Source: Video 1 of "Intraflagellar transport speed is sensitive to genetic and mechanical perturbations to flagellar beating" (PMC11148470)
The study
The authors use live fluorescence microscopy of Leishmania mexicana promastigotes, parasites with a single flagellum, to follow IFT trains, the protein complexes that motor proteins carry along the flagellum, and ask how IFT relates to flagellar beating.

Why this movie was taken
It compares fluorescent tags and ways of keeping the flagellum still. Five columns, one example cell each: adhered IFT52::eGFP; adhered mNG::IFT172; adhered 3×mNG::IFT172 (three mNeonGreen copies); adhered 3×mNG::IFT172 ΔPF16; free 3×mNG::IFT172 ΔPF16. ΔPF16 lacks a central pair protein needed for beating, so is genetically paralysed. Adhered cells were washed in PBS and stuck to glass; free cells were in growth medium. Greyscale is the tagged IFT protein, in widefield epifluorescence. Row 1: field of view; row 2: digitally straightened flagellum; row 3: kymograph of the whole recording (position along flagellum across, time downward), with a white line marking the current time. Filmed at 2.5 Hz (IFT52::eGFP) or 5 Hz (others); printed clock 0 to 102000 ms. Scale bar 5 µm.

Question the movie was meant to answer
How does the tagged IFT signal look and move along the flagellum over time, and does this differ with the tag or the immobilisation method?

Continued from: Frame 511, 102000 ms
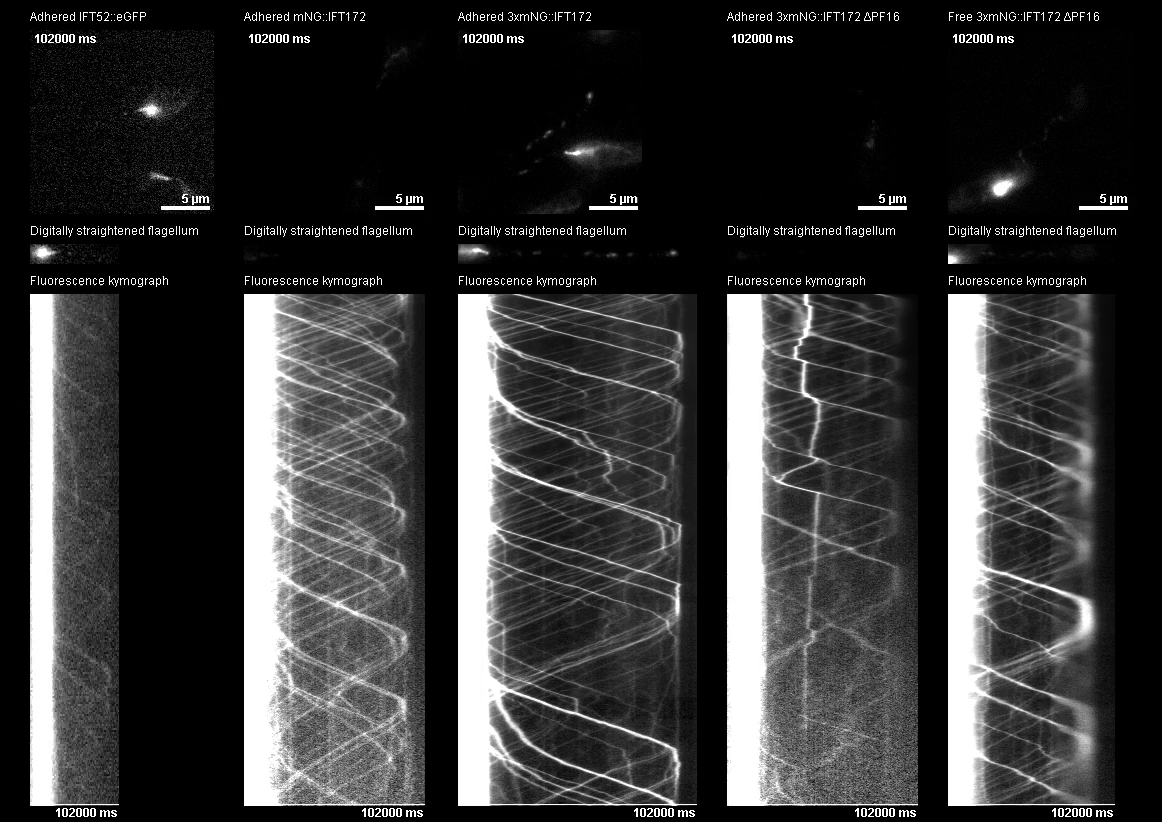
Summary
Each *Leishmania* flagellum receives IFT172 from a large basal pool in trains that motors, presumably kinesin-2, carry to the tip. There they dwell, and weaker trains return, presumably on dynein-2. In the adhered 3×mNG::IFT172 cell, a train reached the tip at about 7.5 s and dimmed some 4 s later, and a last large train was at or near the tip at 102 s. Outward runs slowed during the recording, from 2.2 to about 1.4 µm/s in that cell, with similar falls in mNG::IFT172 and free ΔPF16. Several small trains returned at about 1.4 µm/s around 70 s. Loads left slowly at 7-10, 19-24, 31-34 and 80-90 s, then sped up. Free ΔPF16 cycled similarly: a large load left at 54-55 s, arrived at about 61 s and had dimmed by 68-70 s, so neither PF16-dependent beating nor adhesion is needed for turnaround. In adhered ΔPF16, a train stalled from the start and shifted tipward as other trains passed it. It ran baseward from 33 to 37 s, met an outgoing train, and part of the joint signal was left at the same site from about 40 s. Bleaching later hid much of the mNG::IFT172 and adhered ΔPF16 traffic.

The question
The movie answers partly. IFT172 appears as punctate trains moving both ways, with tip dwell, under either tag (0 ms frame and kymographs). IFT52::eGFP gives only faint tracks at about 0.7 µm/s, the clearest at 70-76 s; different protein, fluorophore, frame rate and a short flagellum prevent blaming eGFP alone. Triple mNeonGreen remains readable to 102 s in the adhered cell with PF16, whereas mNG::IFT172 is very dim by 70.4 s. Paralysis and adhesion both permit two-way IFT. Adhered ΔPF16 shows a long stall (16.8 and 32.4 s) absent from free ΔPF16, whose tip is defocused. Because speed falls with time in free cells too, speeds should be compared only at matched times. With one cell each, differences in speed, frequency or stalling cannot be assigned to tag or method.

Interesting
1. Large loads resolve into closely spaced trains (25 s, about 44 s), and few bright departures occur before the burst at about 77 s. IFT172 may accumulate at the base and be released in clumps; in *Chlamydomonas*, trains queue in the basal pool for release (PMC5451262). I am moderately sure of the clumping, unsure of the cause. Test: correlate gaps with load size in many cells, and bleach the basal pool to track its refilling.

2. Some trains crawl at 0.2-0.6 µm/s near the base, then speed up, while others, including the largest load in free ΔPF16, did not. Motor engagement or an entry barrier could limit them. I am fairly sure of the slow phase, seen repeatedly in one adhered cell and once in free ΔPF16. Test: image IFT trains with labelled kinesin-2 and a transition-zone marker.

3. A train in adhered ΔPF16 shuttles 3-6 µm from the base, moving tipward as outgoing trains pass (13, 20, 33 s) and probably picked up and dropped again at 37-40 s. This suggests trains can drag one another past a snag. In *T. brucei*, trains use only two sets of doublets, and visible collisions had not been reported (PMC4015504); in *Chlamydomonas*, trains pause when their membrane cargo sticks to glass (PMC3679542). I am sure of the stall and its timing with passing trains, unsure of the mechanism. Test: two-colour trains to detect exchange, and stall counts in adhered and free cells with and without PF16.

